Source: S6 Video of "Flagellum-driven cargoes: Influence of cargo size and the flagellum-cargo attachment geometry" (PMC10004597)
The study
The authors use theory and simulation to ask how a micron-sized bead is propelled by an isolated, demembranated flagellum (axoneme) of the green alga Chlamydomonas reinhardtii, depending on the beat waveform, bead size and attachment geometry. Beat patterns filmed in an earlier study are fed into the calculations.

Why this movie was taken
It is the experimental recording supplying the beat pattern for the condition without calcium (0 mM calcium, 80 µM ATP, which reactivates beating); another movie shows 0.1 mM calcium. The stated bead radius is 0.5 µm, but the bead is not labelled. Greyscale 2D microscopy; the bright filament is the axoneme. Two panels show the same field: left, the axoneme with a thin overlaid line, apparently its tracked centreline, with its ends marked by blue and red dots; right, the same plus blue and white lines that build up over time, probably the paths of tracked points. The paper does not give this colour code or say which end is basal. Other filaments in view are not identified. Printed clock 0 to 1000 msec; scale bar 5 µm.

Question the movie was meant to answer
How does the axoneme bend and move over time when reactivated without calcium?

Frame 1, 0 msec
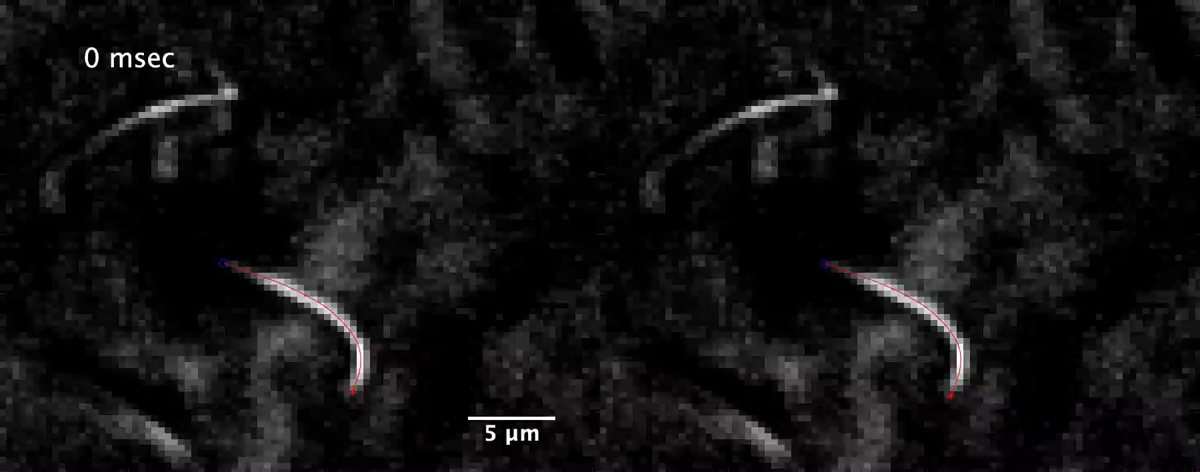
The axoneme is the bare motor of a *Chlamydomonas* flagellum: nine doublet microtubules around a central pair, stripped of membrane and separated from the cell. Dyneins on each doublet hydrolyse ATP and push against the neighbouring doublet. Because nexin links and basal constraints resist free sliding, this shear becomes bending, and imbalance between dyneins on opposite sides sends bends along the shaft, normally from base to tip. With the membrane gone, the bath sets the chemistry: 80 µM ATP, well below cellular levels, should permit beating but slow it. In earlier work, low-calcium axonemes beat asymmetrically, with a travelling wave superimposed on a constant average curvature, and so swam along curved paths; calcium reduced that curvature. This movie tests how the calcium-free beat bends and moves the filament.

At 0 msec the axoneme, about 12 µm along its centreline, forms one arc curved to the same side along most of its length. It is nearly straight toward the circled end and bends most sharply near the starred end. That fits static curvature, a passing bend, or both; a single frame cannot separate them or show beating. Nor does it reveal which end is basal: the circled end's fading could be tapering or loss of focus.

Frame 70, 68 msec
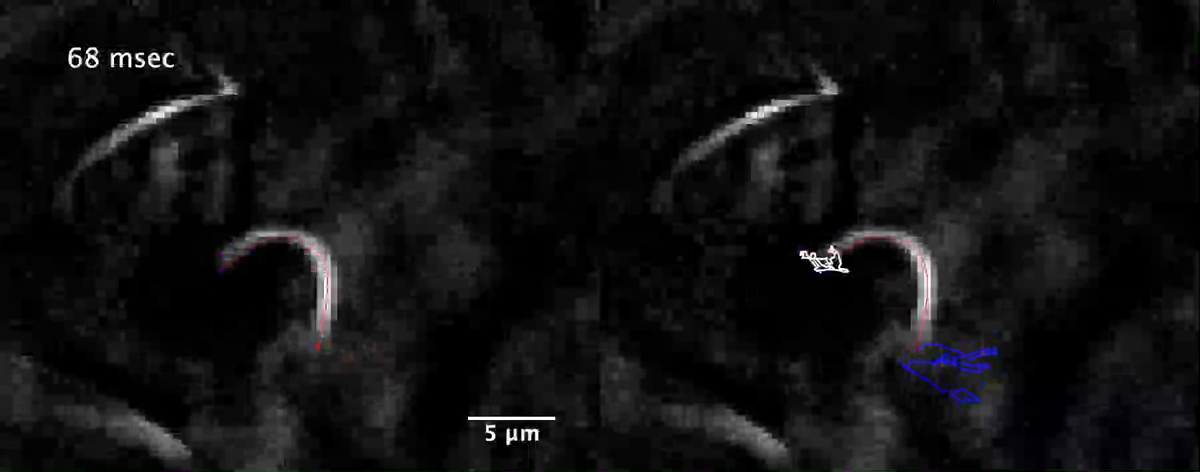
The axoneme is beating, so 80 µM ATP is enough for its dyneins to drive repeated sliding without calcium. It alternates between an open arc (12, 34 and 58 msec) and a tight hook (about 20, 44 and 70 msec), about 24–26 msec per cycle, or roughly 40 Hz. It stays curved to the same side in all these shapes, which supports a constant curvature with a bending wave riding on it: the wave reinforces the arc, then partly cancels it.

The tightest bend lies near the starred end at 0 msec but nearer mid-shaft at 68 msec, so curvature is not fixed in place. The shapes best fit bends travelling from circled to starred end, which would make the circled end basal, though this ordering is inferred. The starred end also sweeps more widely, about 5 µm against 3 µm. Most of each stroke is undone by the next, but not all: the filament already turns about 10° per beat toward its concave side and the circled end gains a little under 1 µm.

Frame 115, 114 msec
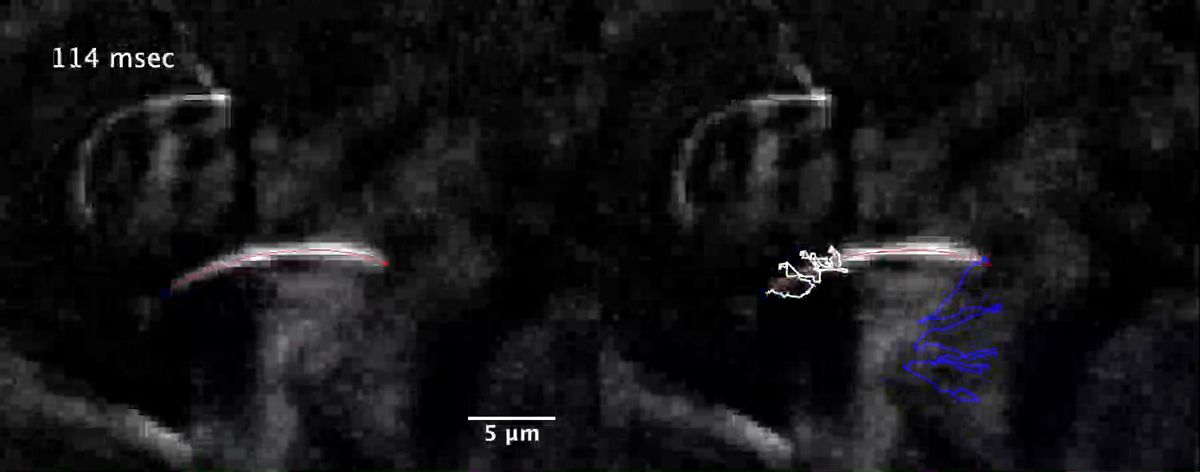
The axoneme sends one principal bend along its shaft and turns as it does so. By 92 msec a bend has formed near the circled end while the starred half lies almost straight; it is mid-shaft at 100, near the starred end at 106, and largely gone by 114, leaving a shallow arc. This sequence strengthens the earlier inference about direction, making the circled end the probable base. Dynein-driven sliding is probably switching on and off in a wave handed along the shaft.

The tightest hooks at about 70 and 98 msec, and the open shapes at 86 and 114, put this beat at about 28 msec (36 Hz), a little slower than the first two.

Between shapes at the same phase of the beat the whole axoneme rotates roughly 20°: the circled end shifts toward the concave side and the starred end the opposite way, so net turning is now clear. That fits an asymmetric beat, whose persistent curvature biases drag-based thrust into rotation.

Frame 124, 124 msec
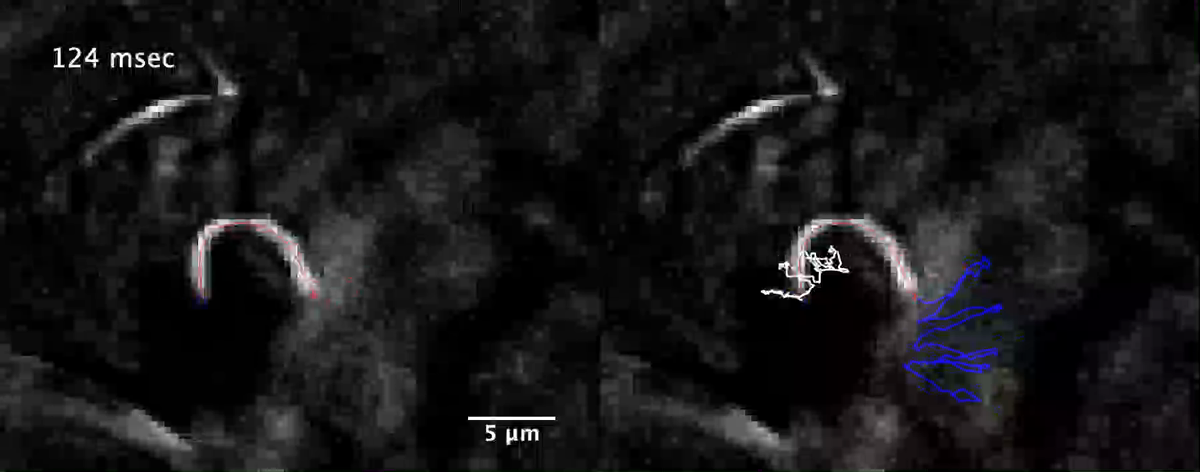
The axoneme launches its next bend, again from the circled end. At 116–118 msec only the last 1–2 µm there curls, while the starred half is nearly straight; by 124 the bend spans mid-shaft and the circled end has become a straight limb of about 4 µm. Dyneins near the probable base have apparently reversed their sliding bias as the active zone moves on. The bend advances at very roughly 0.6 µm/msec, implying a wavelength longer than the axoneme itself, so the shaft holds less than one full wave at a time.

The starred end lags: at 120 it flares slightly against the main curve, so the wave can locally cancel or just exceed the constant curvature, then it sweeps inward about 4–5 µm.

This hook closes about 28 msec after the last, and the four beats since the first hook average 26 msec (38 Hz), so beat length varies by a couple of milliseconds either way. The neighbouring filament also unbends, so it is probably another reactivated axoneme.

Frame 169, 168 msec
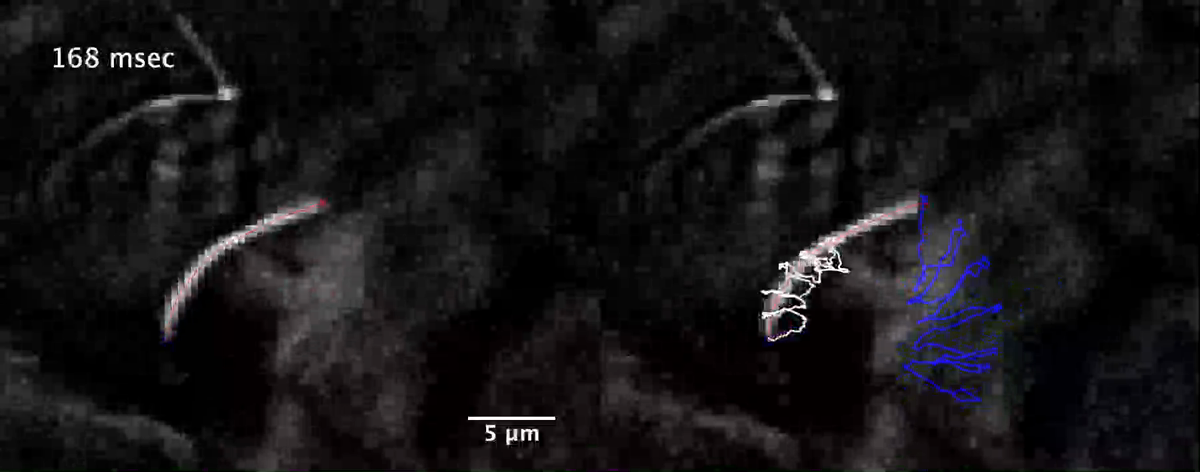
The axoneme completes another beat and turns further, so the cycle now looks repeatable. It unwinds from its hook to nearly straight at 138 msec, with only a slight bend near the starred end. A fresh bend stands about 3 µm from the circled end at 146, reaches mid-shaft at 152 and the starred half at 160. At 168 curvature is gathering again in the circled half. The wave roughly cancels the average curvature but barely reverses it, as expected if dynein activity is biased to one side throughout.

Hooks at 124 and 152 give about 28 msec (36 Hz). The most bent point covers roughly 0.4 µm/msec, but it lingers mid-shaft and then jumps on, so it understates the speed of the wave; the whole curvature pattern moves at about 0.6 µm/msec, and its wavelength still exceeds the axoneme's length.

From beat to beat the axoneme rotates about 15° in the same sense as before and moves forward about 1 µm, circled end first. The starred end's strokes therefore fan out instead of retracing. Water drag stops motion almost instantly at this scale, so this turning must come from beat asymmetry, not coasting.

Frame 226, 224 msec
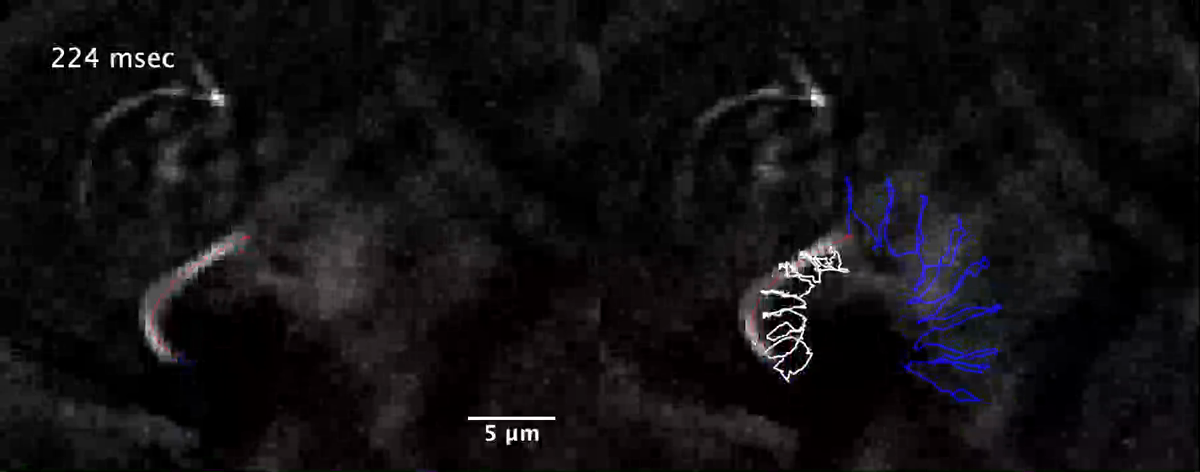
The axoneme runs through two more beats and swims along a tight curve, probably base first. Hooks close near 178 and 202 msec, about 24 msec apart (roughly 41 Hz), a slightly quicker beat than the last. Bends again rise near the circled end, at 196 and 224, while the starred end at 196 flares weakly against the main curve.

The nearly open shapes at 188 and 216 differ by about 15°, in the same sense as before, and their midpoint shifts about 1 µm, mostly toward the circled end; the accumulated tracks show the same small advance per beat. Since the opening arc the axoneme has turned roughly 115°.

Bends travelling toward the starred end push fluid that way, so drag probably drives the filament in the opposite direction, while its persistent curvature continually turns that path. In other isolated wild-type axonemes too, the basal end leads and the path is circular (PMC4924999). At 15–18° per beat a full turn would take about 0.6 s.

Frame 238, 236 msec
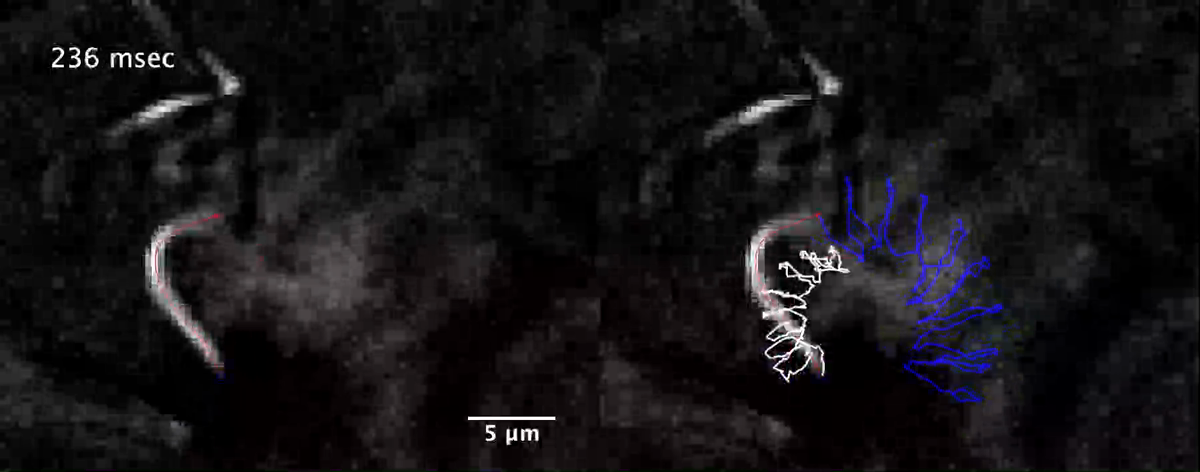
The axoneme carries one principal bend from its circled half into its starred half, closing into a hook and opening again within 12 msec. The bend sits about 3 µm from the circled end at 224 and is mid-shaft at 228–232. By 236 it lies roughly 4 µm from the starred end, trailing a nearly straight 5 µm limb. The most bent point moves at about 0.4–0.5 µm/msec, in line with earlier beats.

The limb behind the bend straightens without reversing, as if wave and constant curvature cancel there while dyneins ahead still drive bending. The ends close to about 5.5 µm by 228 and barely separate by 232. The starred end then swings outward about 3 µm by 236, so this stroke is uneven in speed.

This hook closes about 28 msec after the last (roughly 36 Hz), within the earlier beat-to-beat variation. Shapes at 224 and 236 are different beat phases, so their tilt does not measure net turning.

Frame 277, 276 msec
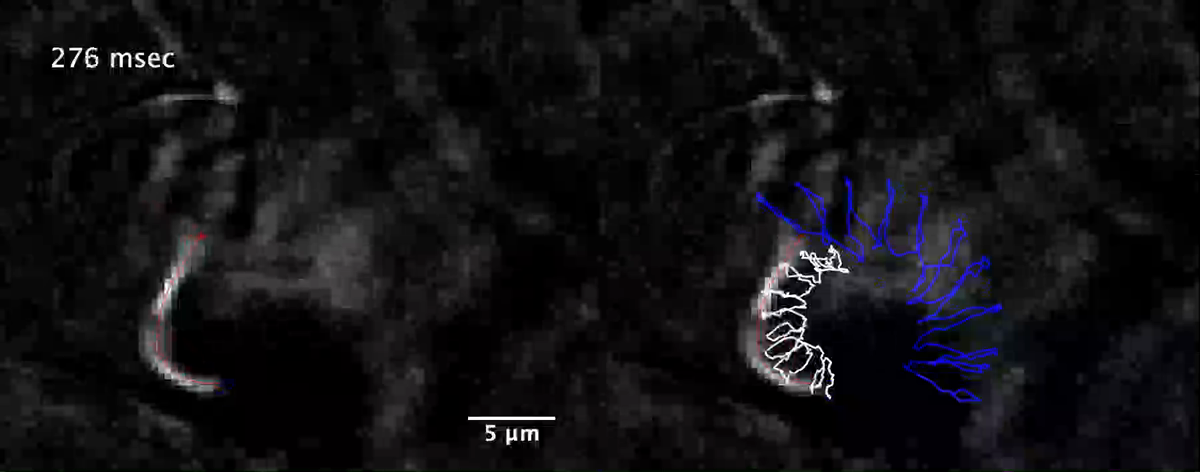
The axoneme completes another full beat and begins the next, keeping the same waveform and turning rate, so its dyneins are cycling steadily with no sign of failing for ATP. It opens at 244 msec and again at 270, and bends rise near the circled end at 250 and 276. Both pairs give 26 msec per beat (38 Hz).

Between 250 and 264 the bend moves from 2–3 µm off the circled end to 2–3 µm short of the starred end, roughly 0.5 µm/msec. The average curvature keeps one bend prominent at a time, so the old bend leaves about as the new one forms even though the shaft is shorter than one wavelength.

The two open shapes differ by about 15°, in the usual sense, with a shift of roughly 1 µm mostly toward the circled end, consistent with base-first curved swimming. The starred end blurs and dims at the same phase, 250 and 276, probably from its fast inward sweep, though a repeated swing out of focus is possible.

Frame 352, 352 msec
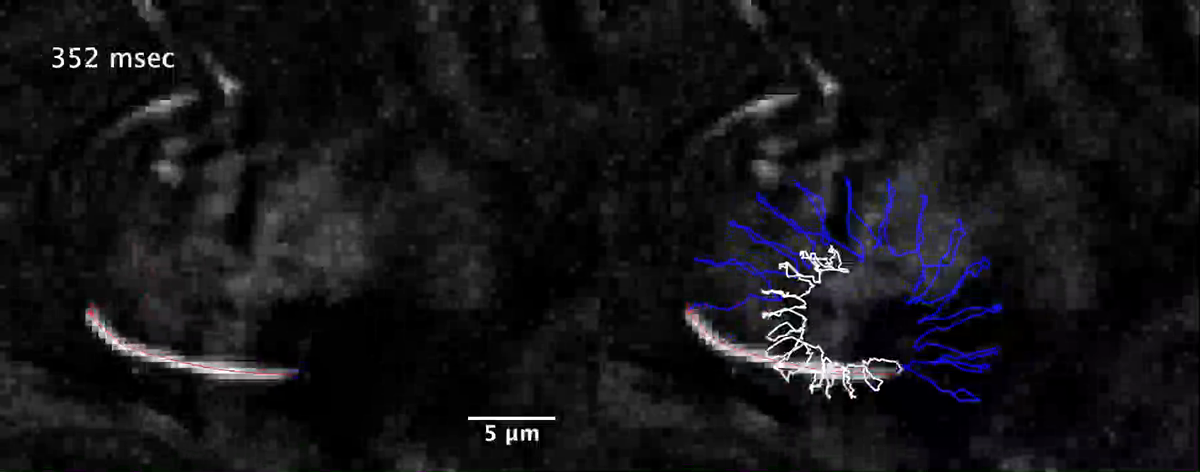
The axoneme runs through almost three more beats and has now swung past half a circle, roughly 200° since the start. That keeps a full turn near 0.6–0.65 s. Between matching open shapes about 28 msec apart (36 Hz) it turns about 17–20°, near the usual step.

The path is now clearer: the circled end leads around a small inner ring while the starred end's strokes fan around a wider outer one, with the concave side facing the centre. The orbit fits persistent curvature steering a probable base-first swimmer.

The axoneme is also probably carrying something. A faint round body appears just ahead of the circled end at 334–342 msec, inside a dark halo that has stayed around that end, and not around the other, since the start. It is probably an attached bead that comes only briefly into focus; its drag would fit the smaller strokes of that end.

These beats each last 26–28 msec, slightly longer than the earliest ones. By 352 the old bend still lingers near the starred end and the circled half is nearly straight. Since earlier beats also varied this much, irregular dynein timing is likelier than ATP depletion.

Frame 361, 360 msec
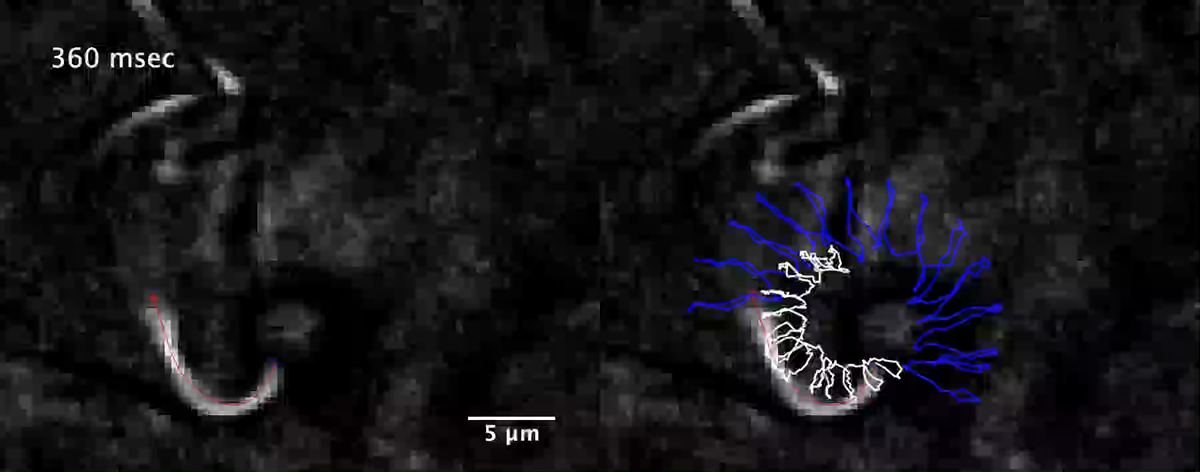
The axoneme starts its next beat from the circled end while the previous bend finishes at the starred end, so successive bends overlap here instead of following one another cleanly. The last curvature near the starred end flattens between 352 and 356 msec as a shallow new bend appears about 2 µm from the circled end. That bend deepens and stands roughly 4–5 µm along by 360. Dyneins near the probable base have evidently re-engaged in the curvature-increasing direction, and their sliding is being handed along.

The stroke accelerates: the starred end moves under 1 µm in the first 4 msec, then about 3 µm inward in the next four. The circled end mostly turns in place until 358 before it too is pulled inward, bringing the ends from about 12 to 8 µm apart. As it turns, the round body brightens again just ahead of it, from 356–360, so the body reappears as this end curls and is probably attached there.

The new bend comes about 28–30 msec after a similar one at 326, in keeping with the recent 28 msec beats. Its brisk growth argues against failing motors.

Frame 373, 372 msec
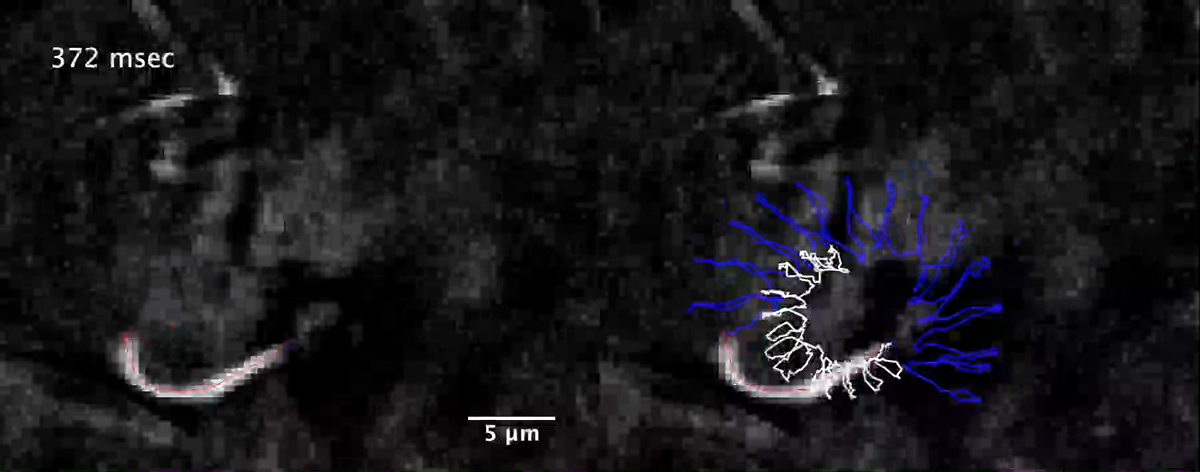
The axoneme passes its principal bend from the circled half to the starred half, completing the hook and starting to reopen. The bend is 4–5 µm from the circled end at 360 msec, near mid-shaft around 364–366, and only about 3 µm from the starred end by 372. That is again roughly 0.4 µm/msec for the most bent point, so the wave propagates at its usual speed. Behind it the shaft straightens into a 4–5 µm limb without bending the other way, so dynein sliding there has probably relaxed or reversed just enough to cancel the average curvature.

The starred end finishes its inward sweep by about 364, with the ends 6–6.5 µm apart, then swings out about 3 µm, fastest in the last 4 msec. The circled end barely moves until 368, then shifts outward about 1 µm, and the round body moves with it, staying just ahead of the shaft.

The hook closes about 28 msec after the one at 336, as did the beat before, so the axoneme has settled for now at about 36 Hz instead of showing a single irregular beat.

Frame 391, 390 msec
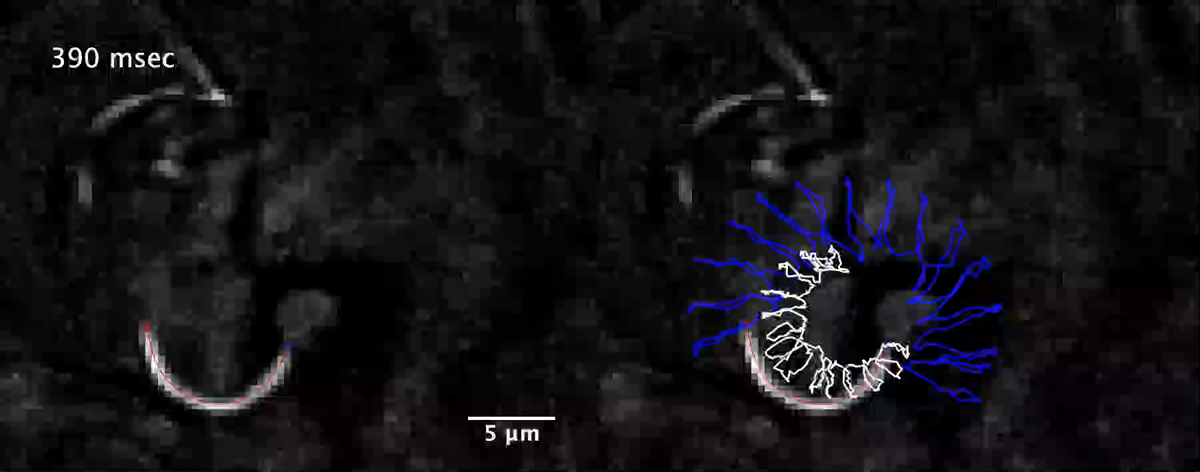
The axoneme releases one bend from its starred end and builds the next from its circled half. The old bend flattens as it nears the starred end at 376 msec, where the shaft behind it is almost straight. By 380 the whole filament is a shallow arc, its ends about 11.5 µm apart. The new bend then deepens about 3 µm from the circled end at 384 and approaches mid-shaft by 390. The shaft never clearly reverses, so dyneins probably modulate a standing curvature rather than bending equally to both sides.

The starred end moves under 1 µm between 380 and 384, then about 2 µm inward by 388. The circled end is pulled inward only after 388. This order repeats the previous beat's, so the stroke's uneven speed looks built into the waveform.

The round body, now brighter and about 3 µm across, keeps to the circled end as it shifts, which strengthens the case that it is an attached load.

Matching shapes at 360 and about 388 give 28 msec (36 Hz). The turn is about 12–15° per beat, at or slightly below the usual step.

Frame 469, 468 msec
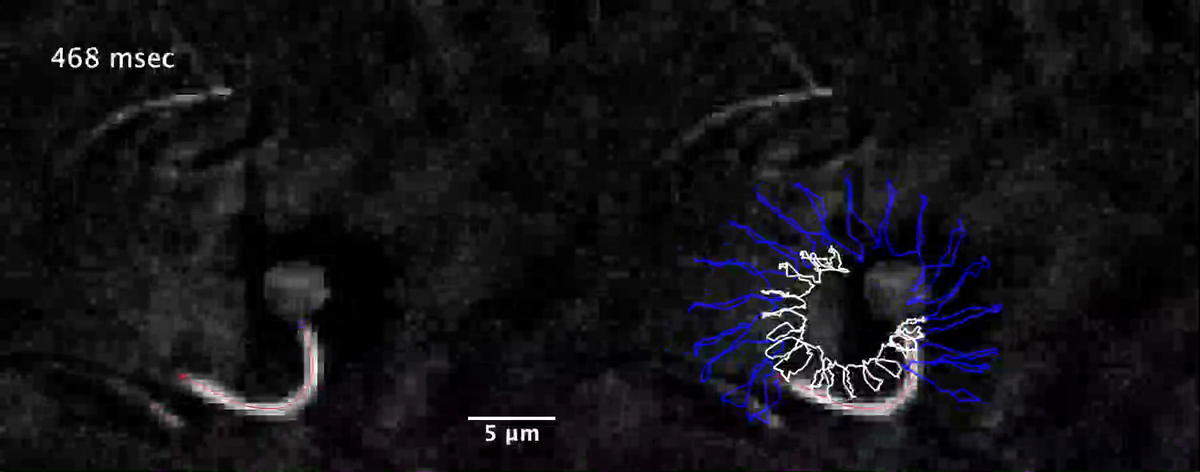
The axoneme completes about three more beats, its dyneins keeping time while it probably hauls a cargo. Open shapes at 428 and 456 msec, and similar bends in the circled half at 442 and 468, give 26–28 msec per beat (36–38 Hz). The old bend ends near the starred end at 428 and 456, and the next one rises from the circled half, so wave direction is unchanged.

The round body keeps pace with the circled end through every phase, so it is very probably the attached bead, though it looks wider than 1 µm, perhaps from defocus and halo. Drag from such a load could contribute to that end's smaller strokes.

The axoneme keeps turning the same way, for roughly 260° overall, but steering has weakened without the beat slowing: matching shapes differ by only about 8–13°, against 17° in the first 350 msec, and the circled end gains about 0.6–0.7 µm per beat against 1.1. The average curvature is unchanged, but the travelling wave has become about a fifth shallower, so a smaller wave, not a straighter shaft, probably explains the weaker turning. Bead drag or the nearby filament beside the starred end could be what damps it.

